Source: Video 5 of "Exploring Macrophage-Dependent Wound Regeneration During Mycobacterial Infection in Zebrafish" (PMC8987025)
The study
The authors inject zebrafish embryos with different doses of the fish pathogen Mycobacterium marinum, cut the caudal fin fold at 72 hours post-fertilization, and follow fin regrowth and macrophages in the living larvae.

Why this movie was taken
It is part of the baseline description, in a larva without infection, and covers the earliest of three filmed periods. The line is Tg(mpeg1:mCherry-F), in which macrophages carry membrane-targeted (farnesylated) mCherry, shown red. The grey background appears to be transmitted light; the paper does not describe it. The fin was cut with a scalpel at the posterior limit of the notochord; the cut edge appears to be on the right. The larva is anaesthetised and held in agarose. Single panel, confocal Z projection (planes 5 µm apart), one stack every 5 min, from 15 min to about 12 h after amputation. No printed clock. Scale bar 60 µm.

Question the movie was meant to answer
Where are macrophages in the cut fin, and how do their number and position change, if at all, over the first 12 h?

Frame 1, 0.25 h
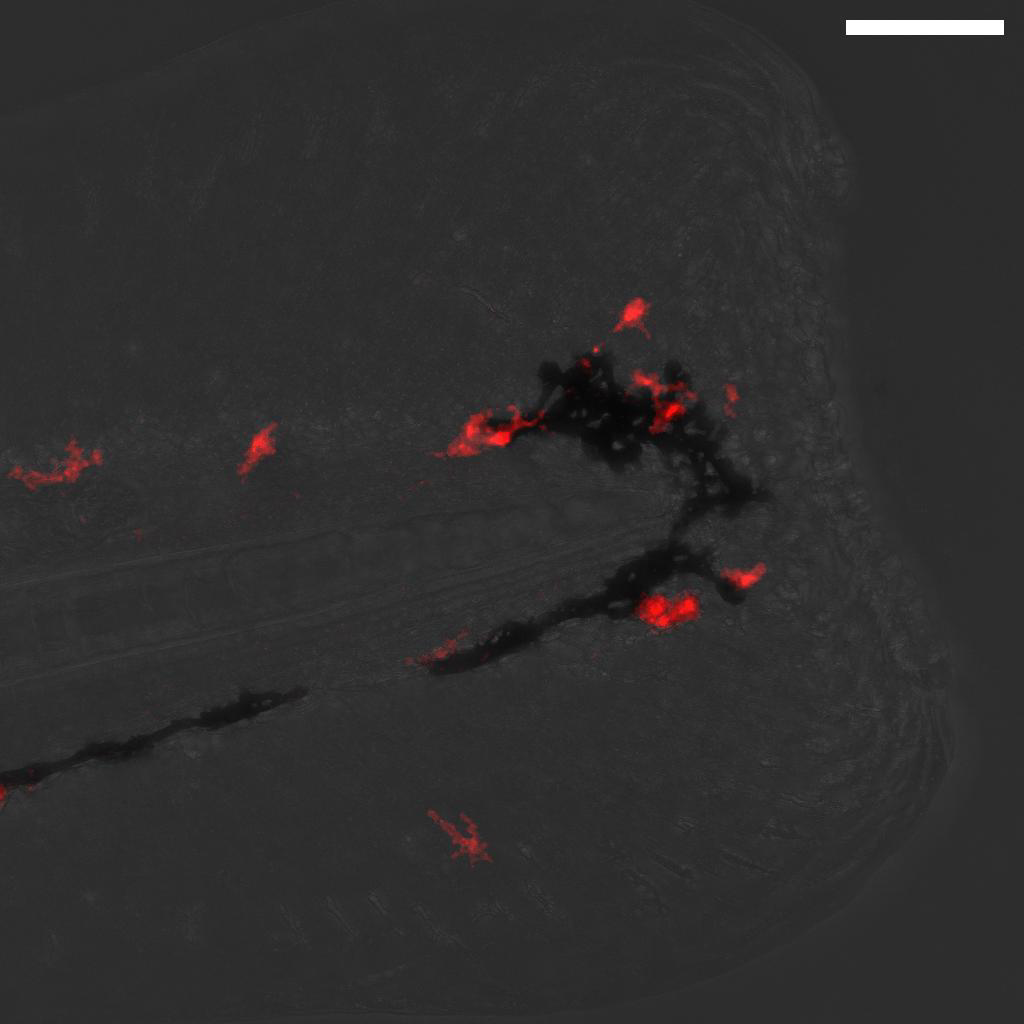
The larval caudal fin fold is two thin epidermal sheets around a little matrix and mesenchyme, supported by collagen-like actinotrichia and free of bone at this age. Notochord and muscle end at its base, where melanophores, dark with melanin, wrap the notochord tip. In other larval fin-fold cuts, actomyosin contracts the wound margin within about ten minutes (PMC9828577). Hydrogen peroxide helps guide neutrophils (unlabelled here), whereas macrophage recruitment survived inhibition of reactive oxygen species but fell when calcium signalling was blocked (PMC8032883). Macrophages clear debris and later support regrowth. Membrane mCherry outlines them, so this movie can test whether they gather at an uninfected wound, when, and from where.

Fifteen minutes after the cut, macrophages have not massed at the wound. Roughly ten are visible, and most sit around the notochord tip and its melanophores, with a few further forward along the trunk and one branched cell alone in the fold. The nearest is still some 45–50 µm from the cut margin. Some are branched or elongated, others compact; one frame cannot show whether any are migrating, and the cluster may be mostly residents. Melanin could hide others. The tissue behind the cut looks crumpled, with curved folds at its corners, probably because the margin has already contracted.

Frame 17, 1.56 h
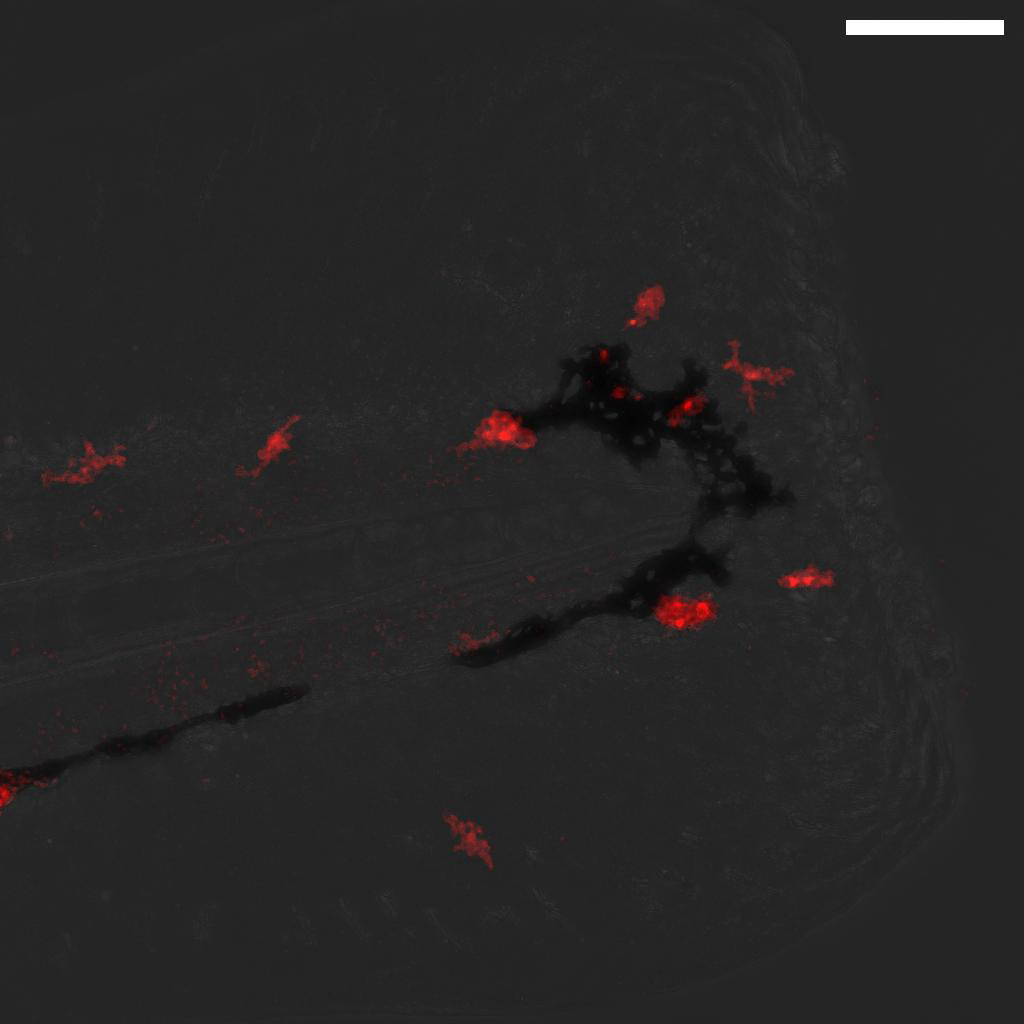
Two macrophages near the notochord tip have left the melanophores and advanced into the fold toward the wound, so the early response is local and selective. The dorsal one leaves the pigment after about 0.9 h, spreads into long branches and joins a small mCherry-positive fragment ahead of it; the frames cannot show whether it engulfed that fragment or merely overlaps it. The ventral one becomes branched, then elongated, and gains about 15 µm beyond the movement of nearby tissue. Both remain some 25–35 µm short of the margin.

The melanophores at the notochord tip shift about 10 µm toward a nearly stationary margin, possibly as the stump contracts or relaxes, so the similar shifts of several other macrophages are probably passive. One macrophage beside the pigment retracts its process and rounds up, while the lone fold cell stays put. No clear newcomers enter. Damage signals probably guide the two movers, but this movie does not report them.

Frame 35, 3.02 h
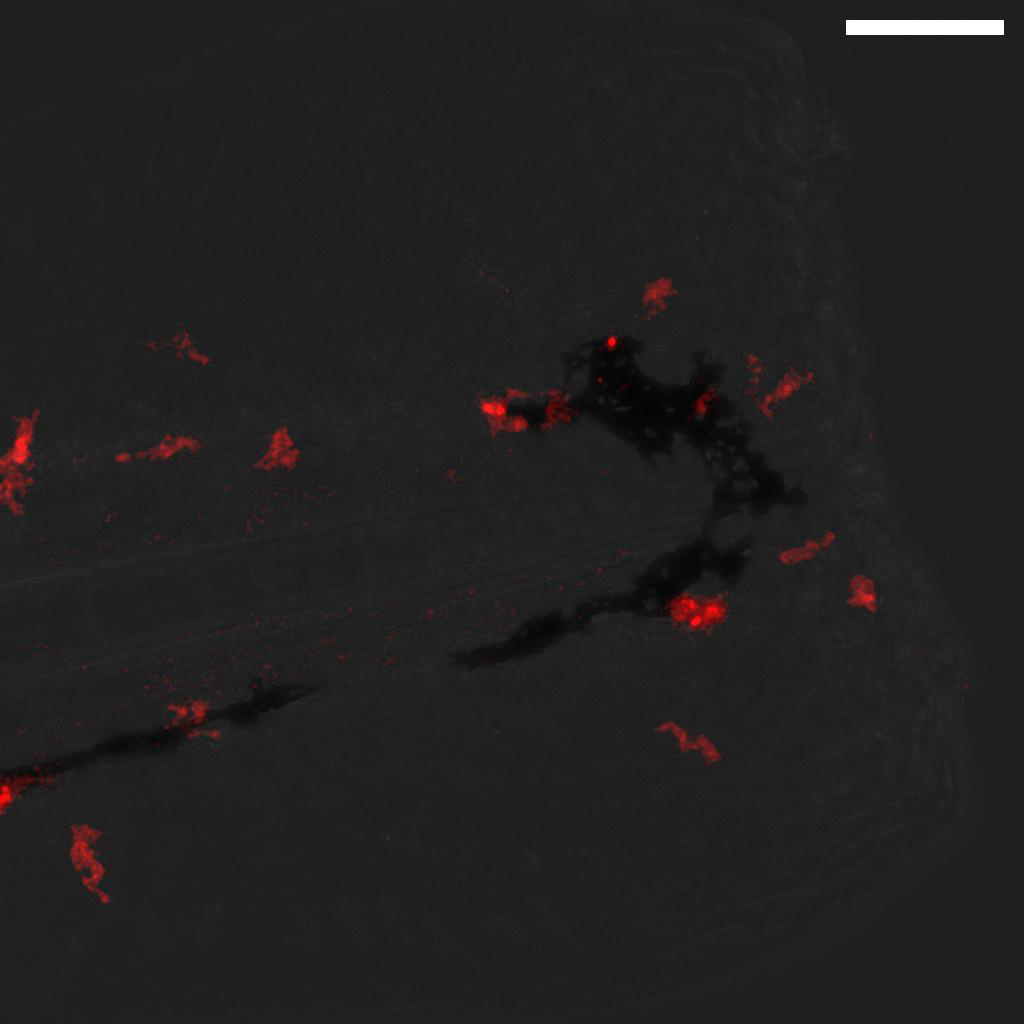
Recruitment now draws on more distant macrophages: cells enter along the trunk and both folds while others advance on the wound, consistent with a spreading or relayed signal, though no signal is reported here. The lone ventral fold macrophage, almost stationary until about 2.05 h, then crawls roughly 90 µm tailward in an hour. A dim macrophage on the ventral melanophores speeds up after the same time, slides past the compact bright cell and enters the fold behind the earlier ventral mover, covering some 130 µm. That first mover is now within about 20 µm of the margin.

Recruitment remains selective. The bright macrophages beside the pigment barely move, perhaps because they are residents or busy with debris. The dorsal mover advances slightly, then lingers, reshaping its processes as if surveying. It separates from the mCherry-positive fragment, which stays behind, arguing against complete engulfment earlier. Macrophage numbers in view rise by about four, mainly through arrivals from the trunk side, but none has massed at the cut.

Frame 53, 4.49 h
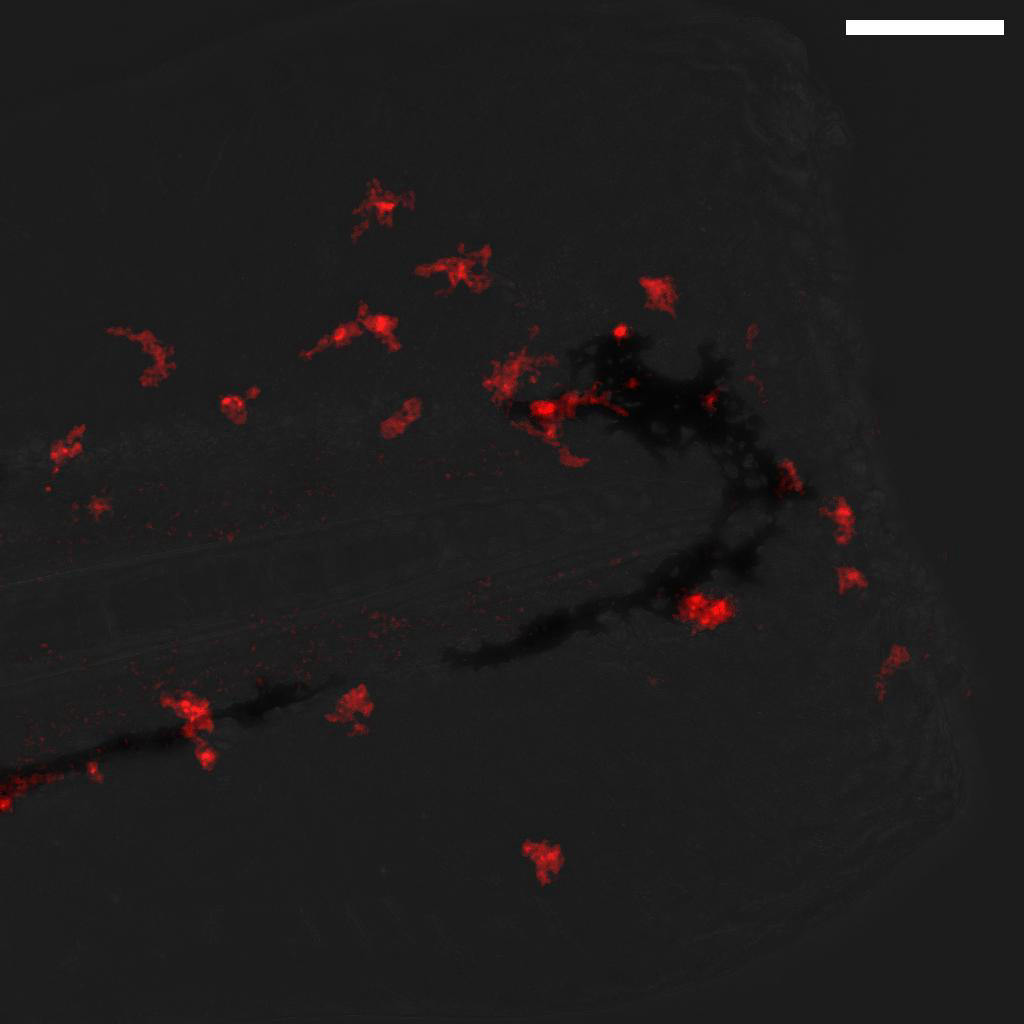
Recruitment has become a sustained influx: the larva shows roughly two dozen macrophages, up by perhaps seven or eight, with new cells entering mainly along the dorsal trunk. They crawl tailward, some stretching out, then take different routes: some fan into the dorsal fold and some reach the pigment-associated macrophages by about 4.0–4.25 h. Several dorsal cells touch and separate again, so contact does not hold them together. Ventrally, one macrophage leaves the melanophores and covers about 145 µm into the fold.

Near the cut, the former lone fold cell joins the two earlier ventral cells by about 3.5–3.8 h, leaving three spaced out some 15–20 µm from the margin. The dorsal mover turns and travels about 30 µm parallel to the margin, back to the pigmented tip. This suggests patrolling or a local cue near the notochord stump rather than a simple pull to the edge. The bright ventral pigment-associated macrophage stays put, and the dorsal margin remains nearly empty, so supply is outpacing accumulation at the wound.

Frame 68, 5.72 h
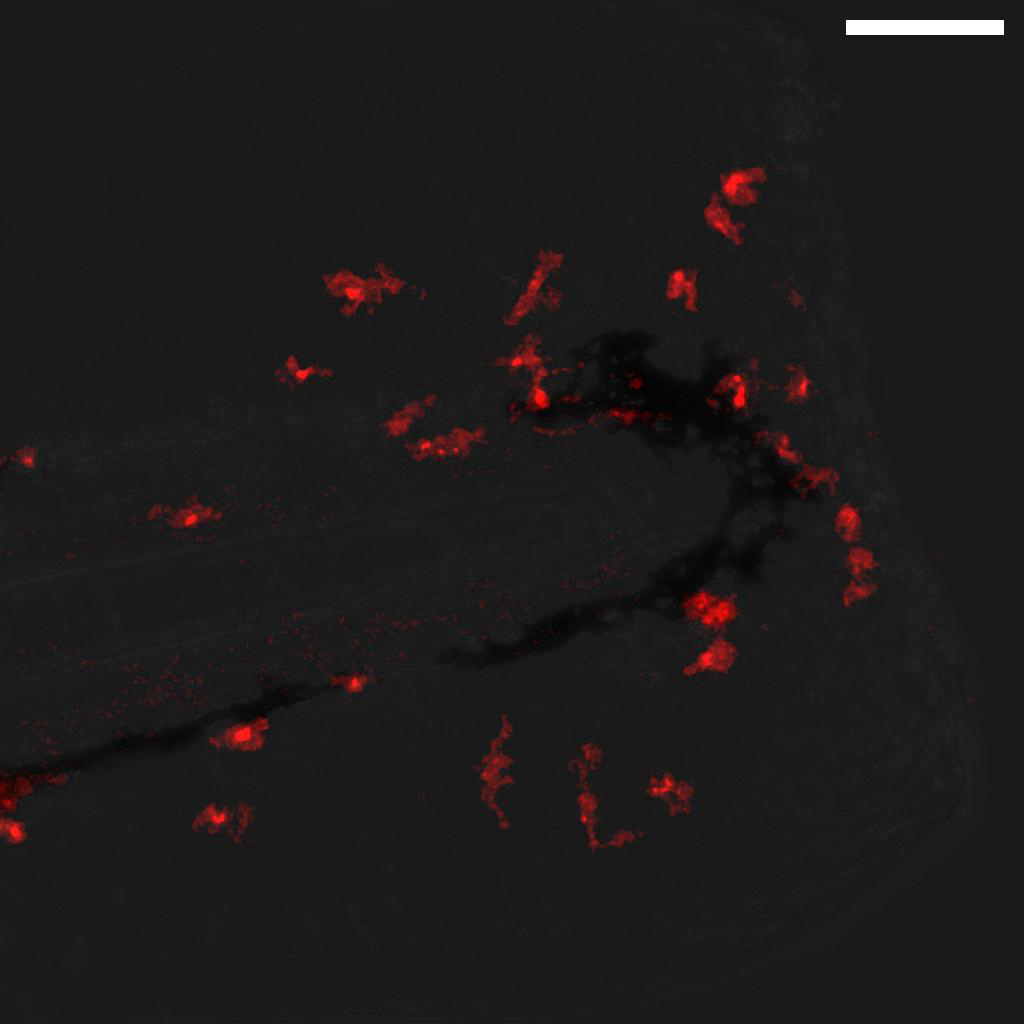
The influx is now becoming accumulation near the wound, because macrophages that cross the dorsal fold tend to slow down as they approach the cut. The leader crawls tailward at roughly 3 µm/min or more, stops about 25–30 µm from the margin at 5.15 h, and barely moves afterwards; a second settles beside it. The compact macrophage on the dorsal melanophores, stationary until about 4.9 h, apparently slides some 45 µm tailward. Arrival probably exposes cells to retention cues or to debris worth clearing, though neither is visible.

Near the notochord tip, macrophages now form a loose chain. The most ventral margin cell reverses and joins it, leaving the ventral margin almost empty, so positions are still being redistributed. Ventrally, newcomers spread from the pigment into the fold and from the trunk side, while one stops beside the bright, immobile pigment-associated macrophage. About 30 macrophages are visible, and those within roughly 50 µm of the cut have about doubled.

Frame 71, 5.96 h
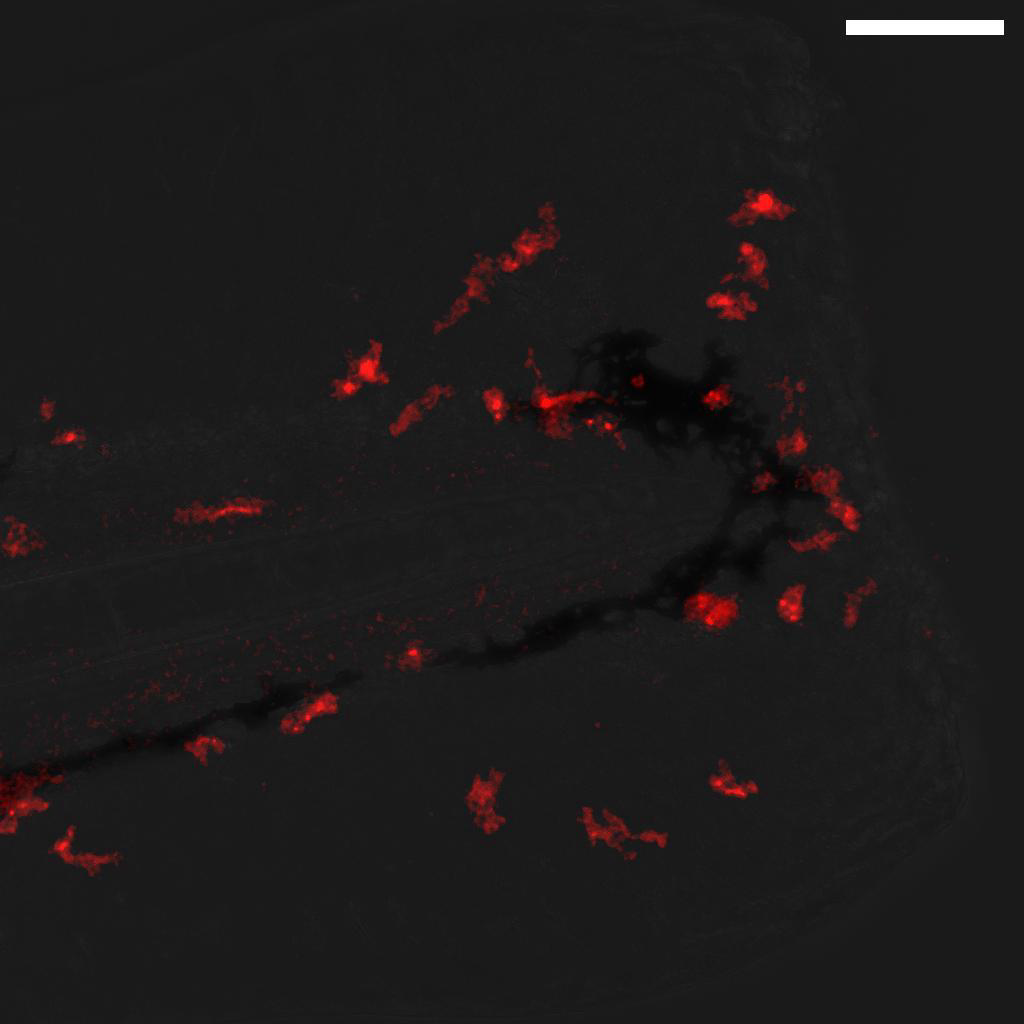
Macrophages keep redistributing along the wound while more arrive behind them. The three dorsal cells near the cut now form a loose row roughly parallel to the margin. The rearmost gains about 20 µm tailward, the middle one drifts toward the notochord tip, and the leader creeps some 12 µm, so slowing there is not a permanent arrest.

The ventral newcomer beside the bright pigment-associated macrophage stayed only briefly. It leaves at about 3–4 µm/min, covers some 35 µm and slows next to the chain at the tip, while its neighbour still does not move. Cells in that chain shuffle and change shape quickly, which fits local searching better than anchoring.

In the dorsal fold, one macrophage apparently catches up with another that has little net movement; they touch without proof of signalling. Ventral cells along the trunk advance about 25–30 µm, but one in the fold turns back toward the pigment. A cell also appears on the trunk side, and the ventral margin remains nearly empty.

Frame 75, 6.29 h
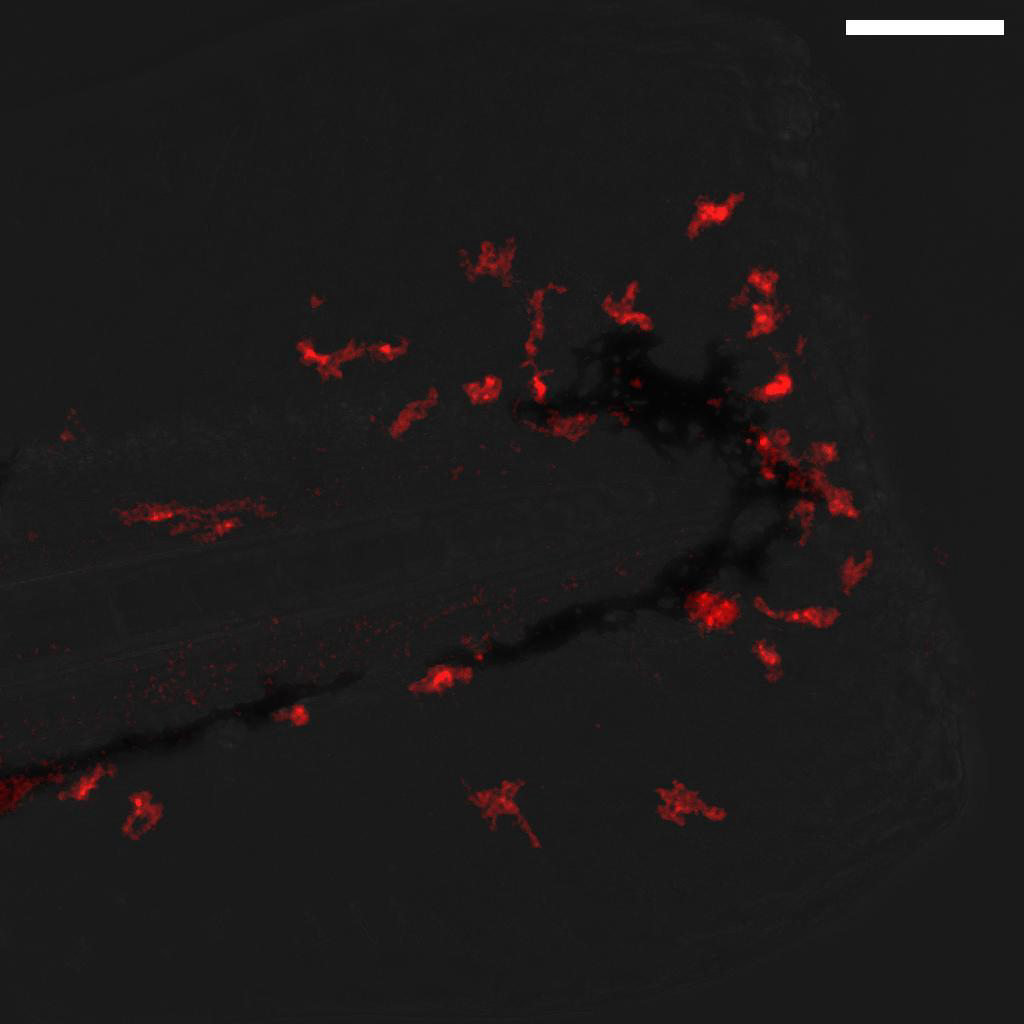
Macrophages converge on the notochord tip more than on the cut edge, which favours a local attraction or retention cue there, possibly debris or a stump-derived signal. In the ventral fold, one cell turns and covers about 45–50 µm roughly parallel to the margin, ending beside the ventral end of the chain. In the dorsal fold, the touching pair separates by 6.12 h: one cell heads for the pigmented tip at about 3 µm/min, while the other backs away toward the trunk.

The dorsal leader also retreats nearly 20 µm from the margin, so arrival there is reversible. The two cells behind it close up, and a macrophage emerges about 20 µm from the melanophores toward them. Another mCherry-positive process or stretched cell reaches roughly 40 µm into the dorsal fold from the pigment.

Supply continues ventrally: trunk macrophages advance about 35–50 µm in single file, passing along the melanophores. The bright pigment-associated macrophage remains in place, and the total stays near 30.

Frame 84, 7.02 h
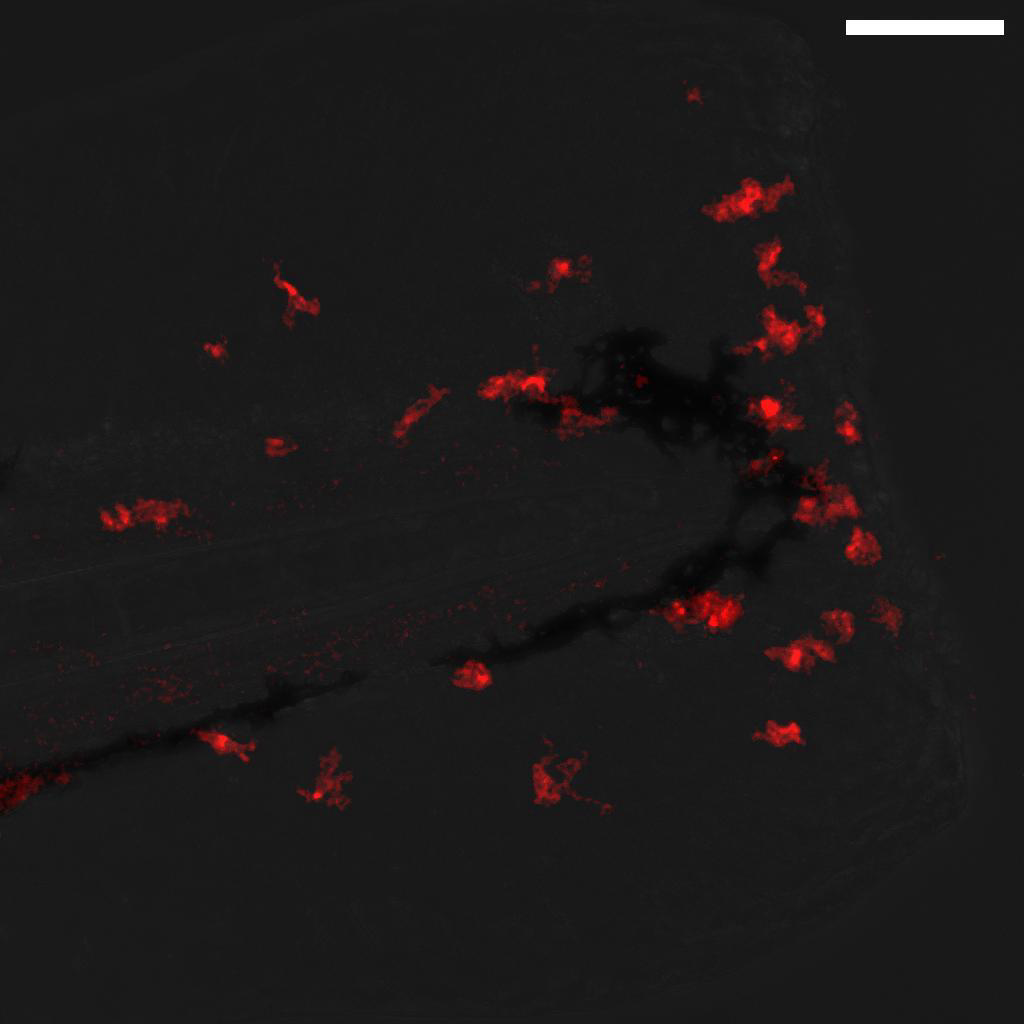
Macrophages now spread along the cut in a nearly continuous, spaced arc, from the dorsal fold past the notochord tip into the ventral fold. This weakens my suggestion of a preferred cue at the tip: attraction appears broader. In the dorsal fold, one cell advances about 70 µm in 20 min, then slows beside the former leader; another emerges near the melanophores and joins the row by about 6.5 h. Individual cells keep trading places, so the group persists without fixed anchoring.

The ventral melanophore border remains a supply route. One macrophage travels about 135 µm along it at roughly 3 µm/min, bypasses the bright pigment-associated cell and reaches the ventral tip group, while three followers gain about 55–70 µm. Another cell stops beside the immobile one.

The long dorsal process was extended by a pigment-associated macrophage: it withdraws while thin branches thread among the melanophores, probably surveying. The total stays near 30, so redistribution accounts for much of the local gain.

